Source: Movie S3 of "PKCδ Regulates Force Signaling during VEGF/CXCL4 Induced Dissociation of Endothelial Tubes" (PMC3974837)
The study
The authors let human microvascular endothelial cells form networks of cords on Matrigel, then add two factors released by platelets, the chemokine CXCL4 and the growth factor VEGF. They test what the VEGF receptor and the kinase PKCδ do in the cords' response.

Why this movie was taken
It is one of a pair (S3 and S4) comparing live HMEC-1 cords in quiescent (low-serum) medium with cords given CXCL4 (100 nM) and VEGF (2.5 nM) immediately before imaging. The shared caption and file order suggest that S3 is the quiescent control, but this is not certain; treat the condition as unknown. Single phase contrast view, no fluorescent marker. One frame every 5 min for about 1 h 20 min (16 frames). Scale bar 50 µm. The text labels, arrows and box were added by the authors; their wording is interpretation, not observation. The short dark curved line near the lower right of the first frame may also be a drawn mark.

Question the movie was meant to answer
How do the cords, the cells within them and the places where cords meet behave over this period, and does the surrounding Matrigel change?

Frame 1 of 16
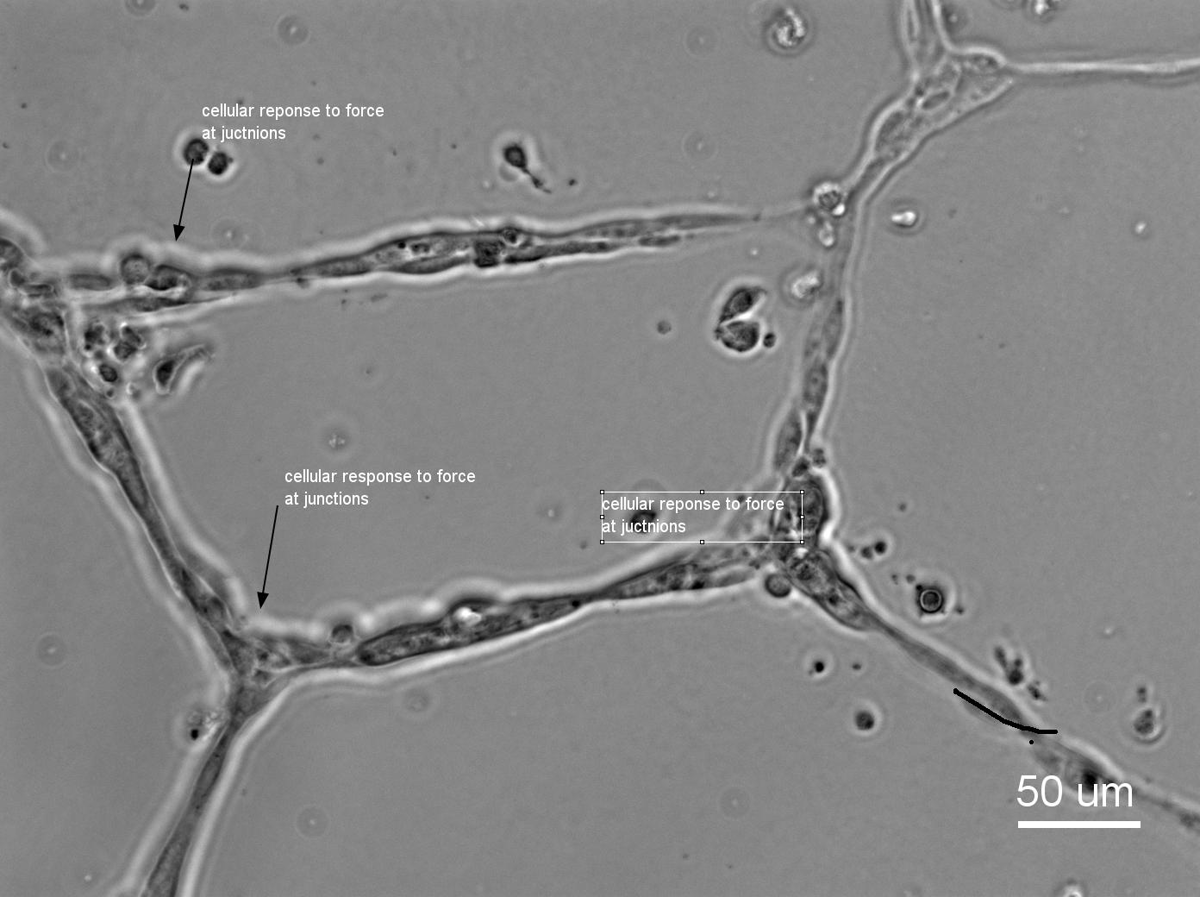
HMEC-1 endothelial cells have assembled here into an established network of cords on Matrigel, a gel of basement-membrane proteins, chiefly laminin and collagen IV. Spindle-shaped cells lie end to end and overlap along each cord, mostly one to three abreast, and several cords converge on multicellular nodes. In such cultures, contractile cells condense together with the pliable matrix into a network under tension (PMC6834294); actomyosin would pull on integrin-bound matrix and on cadherin-based cell contacts. The straight cords and the concave flanks of the nodes fit that balance of pull, but one frame cannot measure force, and "response to force" is the authors' reading.

The links are unequal. The long upper cord thins from overlapping cell bodies to a fine process where it nears the neighbouring cord, probably its weakest attachment. A few rounded or paired cells lie outside the cords, on the gel or loose above it; some may be dying or simply never joined. The open gel looks smooth, with no obvious wrinkles or tracks, and phase contrast cannot show whether the cords have lumens.

The study asks whether CXCL4 and VEGF, through the VEGF receptor and PKCδ, alter cord stability. With the condition unknown, this frame is the baseline: an intact, connected network.

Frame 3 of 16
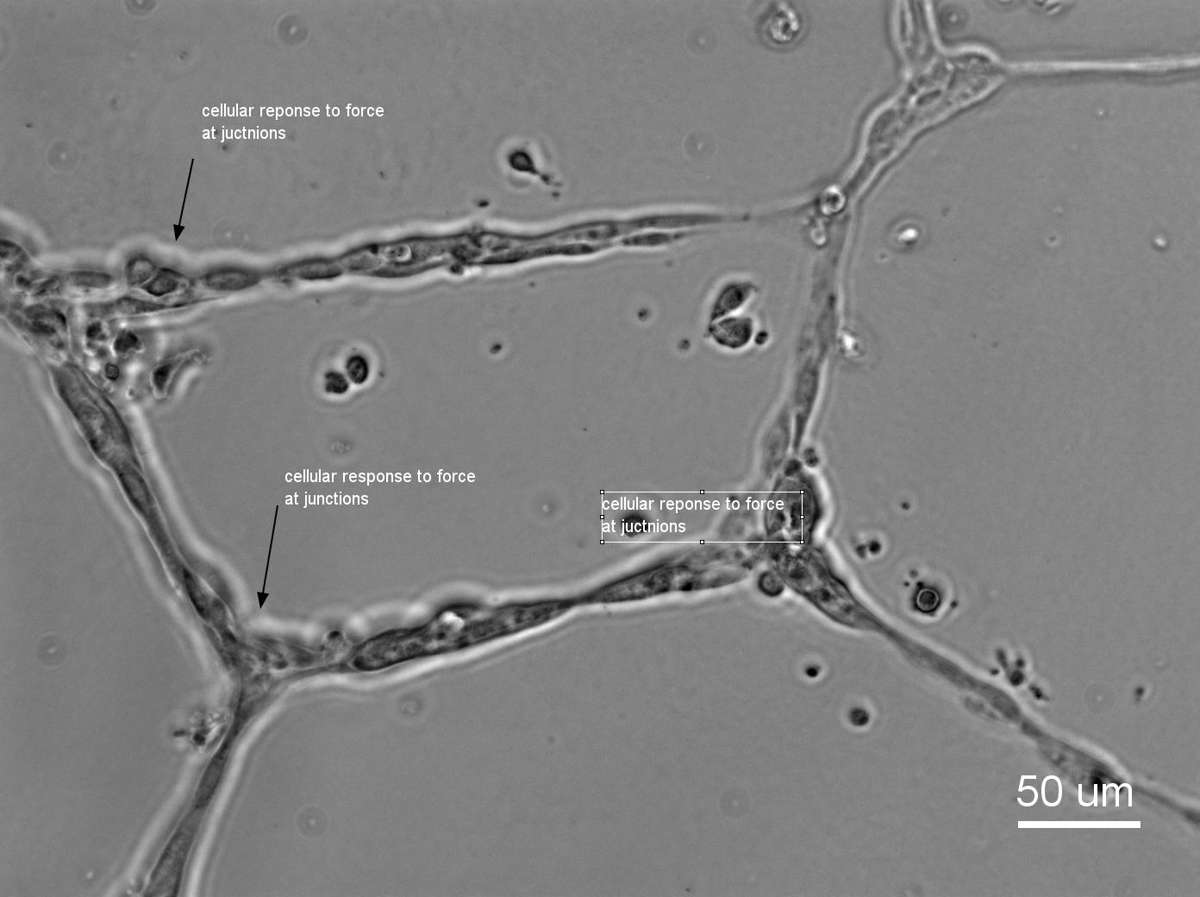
The upper cord is already contracting: over these 10 minutes most of its length slides about 8–12 µm toward the left node, while cells within about 60 µm of that node move only 1 µm or so. The cord is therefore being compacted near the node, where its cells become more distinctly oval and beaded. The tapered far end draws back roughly 7 µm, but a thin process still bridges to its neighbour, so the suspected weak attachment is holding.

The lower cord starts in the same way. Its large dark cell shortens, as its contact with the next cell slides 4–5 µm toward the lower left node while its opposite end hardly moves.

The lower right node moves about 3 µm toward the left node, which shifts 1 µm or less. Nearby bodies on the gel move 1–3 µm a similar way, suggesting that contractile cells are pulling compliant Matrigel with them. The shift is small, so later frames must confirm it.

The rounded pair passes over to the other side of the upper cord at roughly 7 to 14 µm per minute, far too fast for endothelial crawling, so these are probably detached, perhaps dying, cells carried by the medium.

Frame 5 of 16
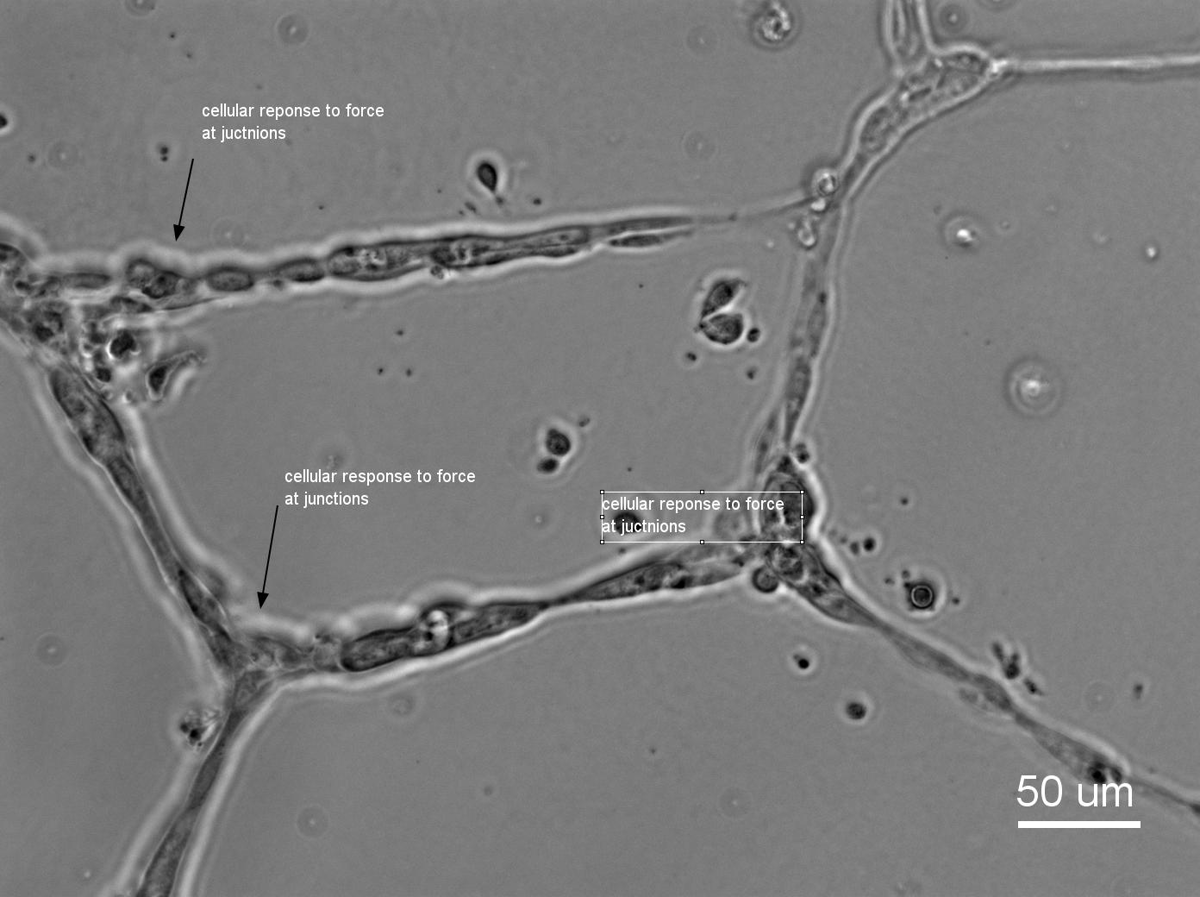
The upper cord is still pulling its cells toward the left node while keeping its far contact. Over 10 minutes, its middle slides another 7–10 µm past an almost stationary node. The upper end cell withdraws more than 10 µm, faster than before, and its broad, faint attachment narrows to a fine, straight strand that carries a small dark remnant where the cell tip used to reach. Actomyosin shortening in the cord cells, with the weaker end yielding, would explain this. The strand is probably a retraction fibre or stretched process, held by remaining adhesions.

The lower cord now shows a large internal shift too. The contact between its dark cells slides about 9 µm toward the lower left node, so the left cell shortens while the tapered end of its neighbour is drawn out, and the cord does not break.

The lower right node and several bodies on nearby gel shift another 2–4 µm, left and slightly up. Structures on the left side move only about 0.5–2 µm, which argues against simple stage drift alone and favours slow gel deformation, although no wrinkles are visible. The rounded pair slows to about 3 µm per minute, then jumps at about 15 µm per minute as it tumbles, supporting passive drift.

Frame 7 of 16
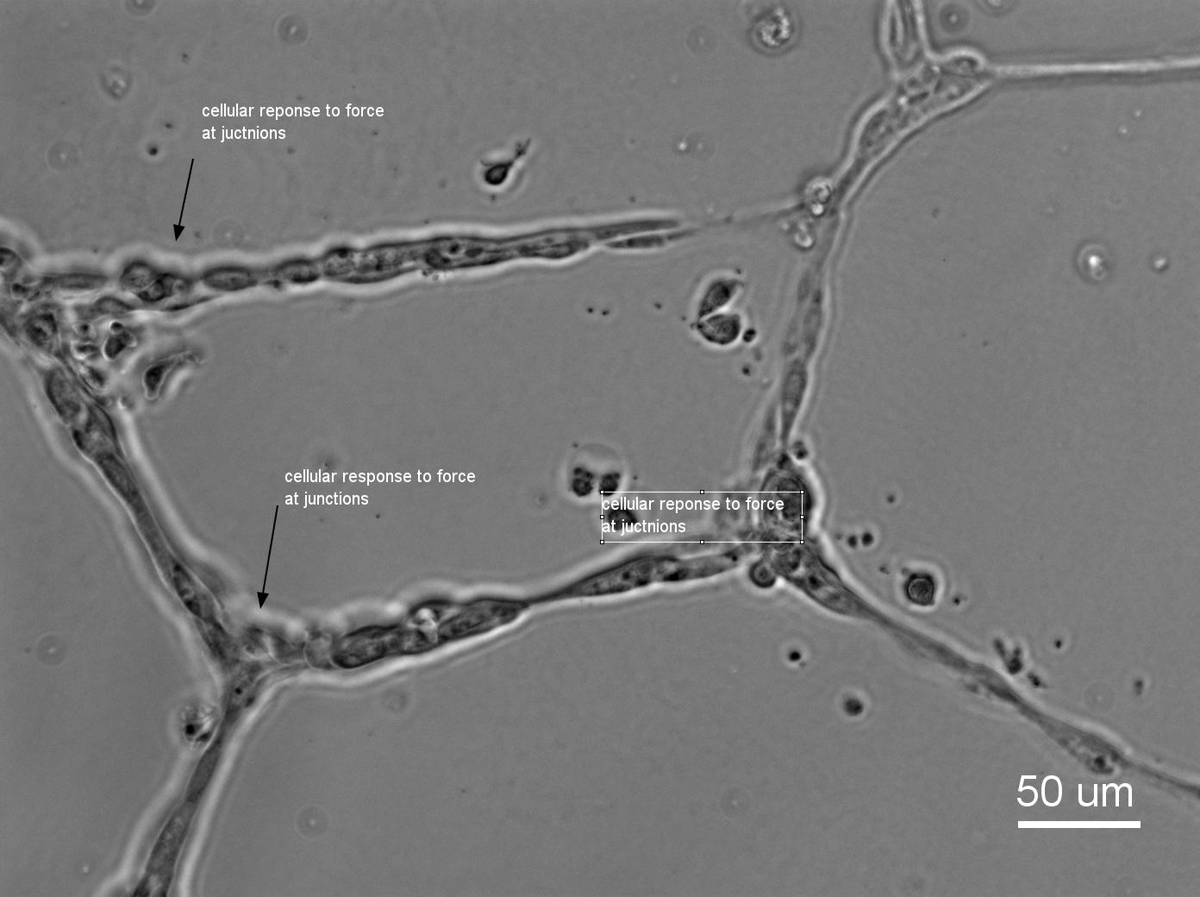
The cords keep contracting without breaking, but the upper cord slows. Its middle slides only 2–3 µm toward the left node in these 10 minutes and its upper end cell draws back about 4 µm, less than half the earlier pace. The thin strand still spans the gap, consistent with a lasting adhesion or stretched process.

The lower cord keeps shortening toward its left node: the dark cells and their tapered contact slide about 5–7 µm that way. That contact holds, probably passing tension between cells.

The lower right node's underside and nearby bodies move another 1–4 µm, now mostly upward, into the network. The cord that descends from the lower left node also begins to slide upward, by about 4 µm, while that node itself moves only 1–2 µm. Such inward movement from different sides favours gradual gel deformation over stage drift, though the focus also changes slightly.

The drifting pair slows to about 5 µm per minute, then nearly stalls beside another body. It looks lobed under a pale dome, probably a large bleb on dying cells. The tailed cell above the upper cord swings out and back, suggesting loose tethering or passive movement, not directed migration.

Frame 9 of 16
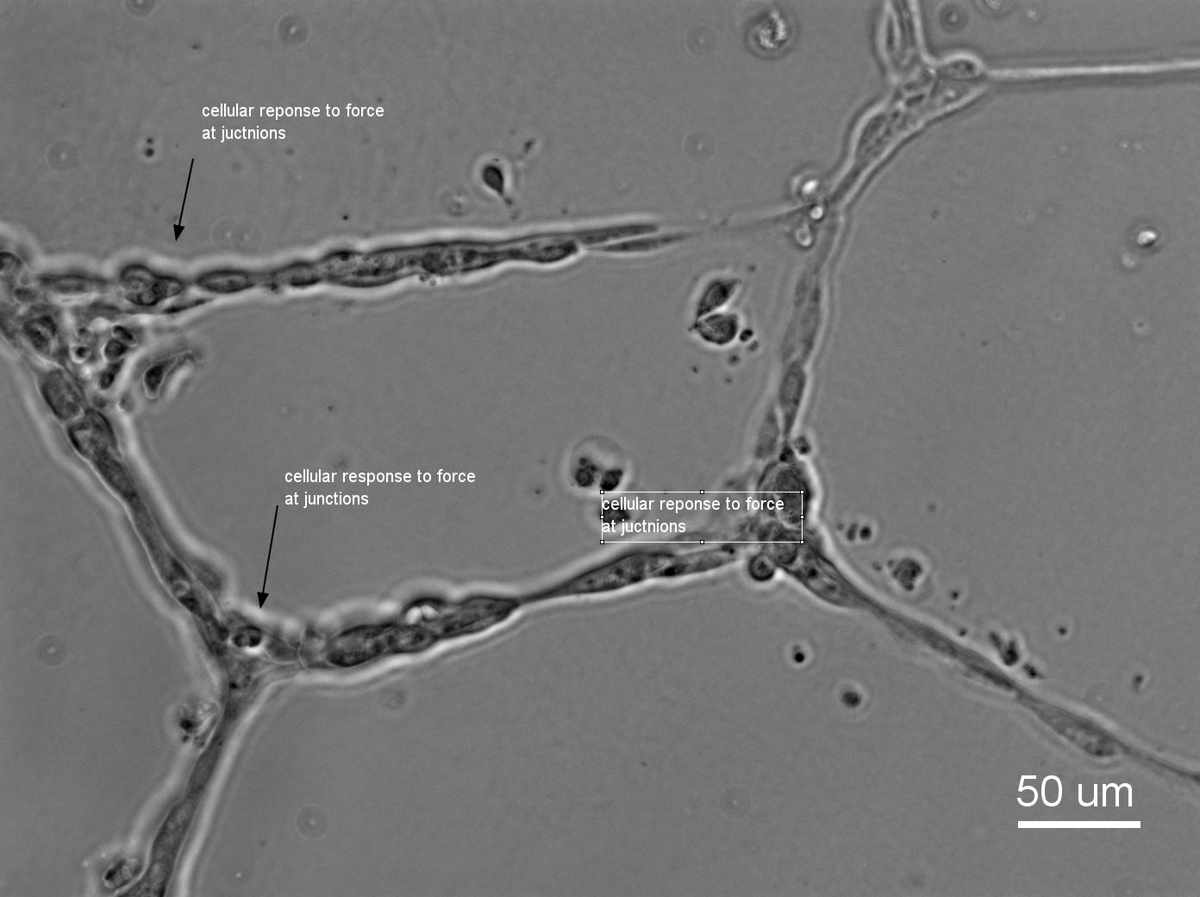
The upper cord keeps shortening, now chiefly at its far end, and its tip shows how the contact is held. The upper of the two end cells withdraws about 8–10 µm, more in the first 5 minutes than the second, while the middle of the cord moves less than 1 µm. The lower end cell draws its body back while its point stays nearly fixed, so it stretches. This suggests that contraction from the left is pulling against an adhesion that has not released; the faint strand still reaches the neighbouring cord, whose small rounded bodies move 1 µm or less.

Beside the left node, a dark cell slips partly beneath its round neighbour, and the sharp line between them breaks up. The cells are probably stacking as the cord packs in here; the frames cannot tell overlap from closer contact.

In the lower cord, the contact between dark cells slides about 3 µm toward the left node without parting, and a rounded cell becomes distinct at that node, by rearranging or entering focus. The cord below this node slides another 4–7 µm up toward it.

Beside the lower right node, a smooth rounded cell swells a pale bleb and becomes ragged and lobed, so it is probably dying. Nearby bodies mostly shift 2–4 µm upward, consistent with gel displacement. The stalled pair shuffles beneath its pale dome but stays put, so it may now be lodged there.

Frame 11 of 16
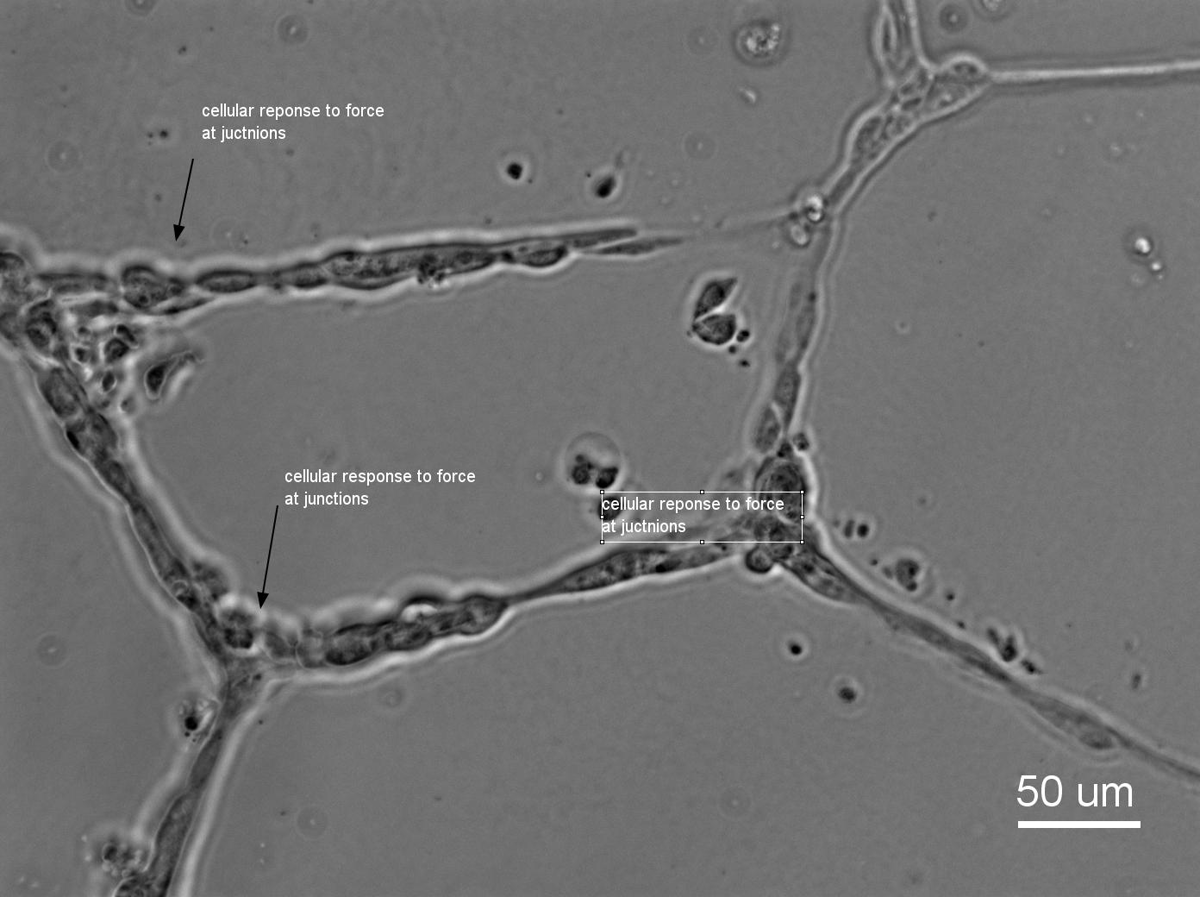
The upper cord is still contracting against an adhesion that yields only slowly, and the shortening now sits in its far half. Over 10 minutes its upper end cell withdraws about 8 µm at a fairly even pace, while cells nearer the left node stop moving toward that node and shift 1–2 µm the other way. The lower end cell's point moves back only about 3 µm, so that cell probably carries much of the remaining load. The strand beyond it persists but looks fainter near that point, either because it is thinning or leaving focus; rupture cannot be claimed.

At the left node, the round cell and the dark cell below it come to share a single outline, completing a close stacking. The left cord starts to indent between two of its cells. In the lower cord, the contact between dark cells slides another 2–5 µm toward the left node, still intact, and the rounded cell at that node enlarges and looks lobed.

The right-hand vertical cord, its lower node and nearby bodies shift only about 1–2.5 µm, left and partly upward, while the cord below the lower left node slides about 4 µm up toward it, again fitting tension passed through cells and soft gel.

Above the upper cord, the tailed cell is replaced by two separate compact bodies about 35–45 µm apart. Their identities are uncertain, but such jumps in 5 minutes indicate loose, drifting cells or fragments, not crawling.

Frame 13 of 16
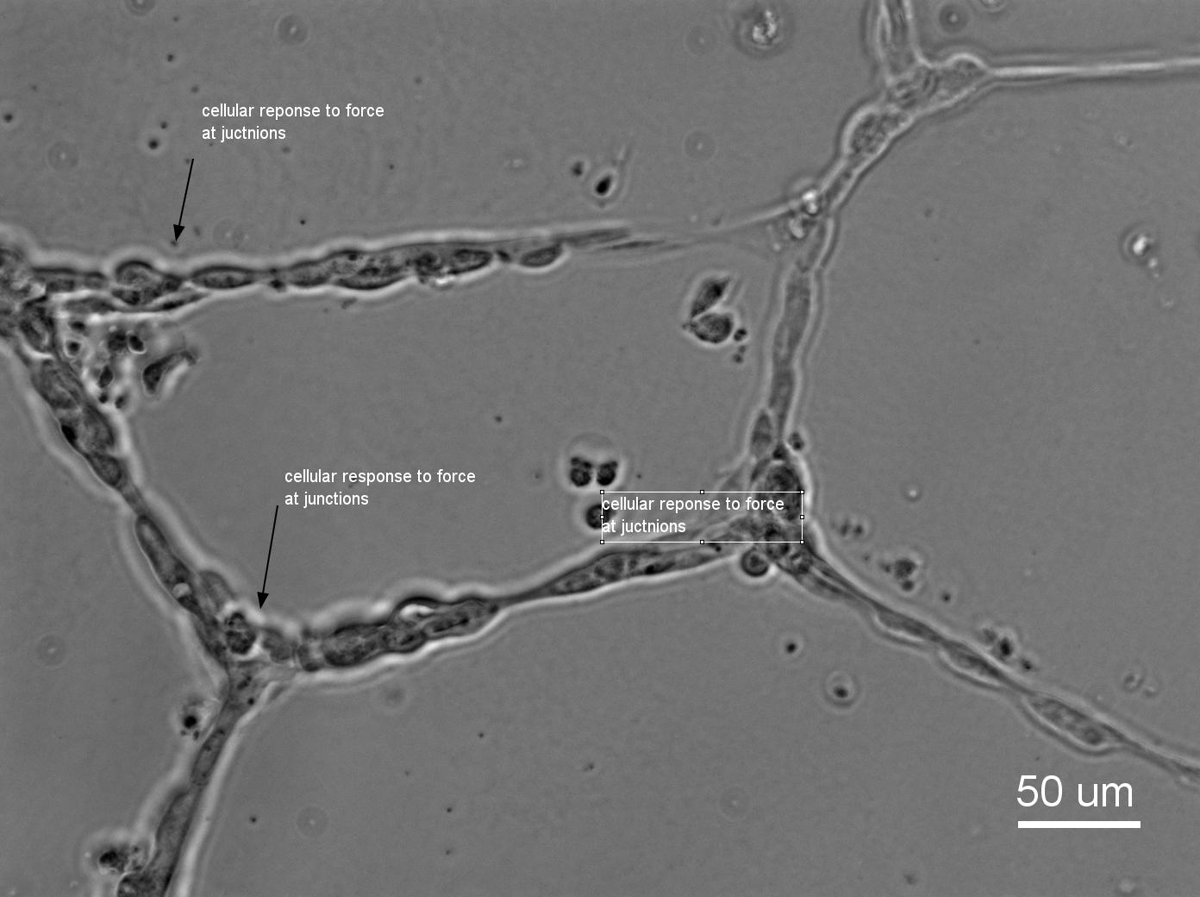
The left vertical cord is now reorganising: two neighbouring cells shorten away from their shared contact and leave a narrow neck. Over the first 5 minutes the indentation pinches in as the lower cell becomes a blunt, distinct oval; over the next 5 the cell ends separate by roughly 10–15 µm, still joined by the neck. Cell contraction under tension probably thins this contact; sliding apart of overlapping cells is another possibility. Cells in the lower right cord also round up into separate ovals, although a focus shift exaggerates cell outlines here.

In the upper cord, the upper end cell withdraws only 3–4 µm. The lower cell's dark point draws back roughly 7 µm, suggesting partial yielding of its adhesion, though defocus may account for some of this. The strand beyond is clearer near the neighbouring cord, so its earlier fading was at least partly focus.

The lower cord's contact slides about 3 µm leftward intact. Bodies below the right node shift 1–2 µm that way, but so does the upper left side, so this step may be partly stage movement. One loose body above the upper cord jumps about 25 µm toward the other, again fitting drift.

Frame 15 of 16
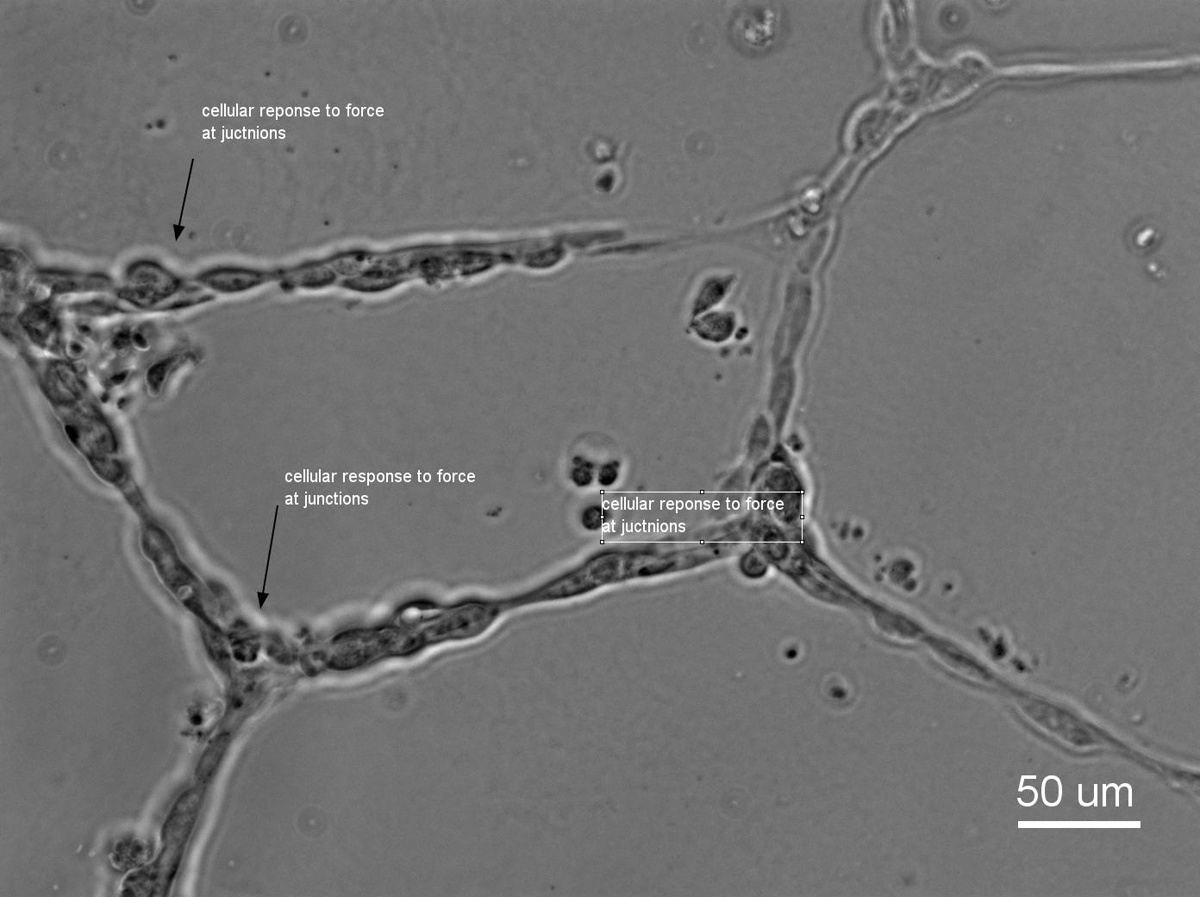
The upper cord's far end has nearly stopped retracting: both end cells' tips shift by only about 1–2 µm, and the faint strand still reaches the neighbouring cord. Pull and adhesion may now be closer to balance at this attachment. The left half of the cord instead moves about 2.5–3.5 µm away from the network's left edge. Most of this is shared: both left nodes and bodies on the gel beside them shift about 2 µm the same way. The gel there may be creeping inward, or the stage may have moved slightly, leaving only about 1 µm for sliding within the cord.

The lower cord's contact between dark cells also stops sliding left and remains intact. At its left node, the lobed, rounded cell settles about 3 µm deeper and becomes more compact, probably through local rearrangement, although slight defocus blurs its neighbours. In the left cord the narrow neck lengthens by roughly 5 µm without parting, as the cell below it draws away and rounds up. Cells in the lower right cord move about 3 µm toward their node, opposite in direction to the left side, so stage movement alone cannot explain both.

The left side is thus no longer a nearly fixed anchor. The gel still shows no wrinkles.

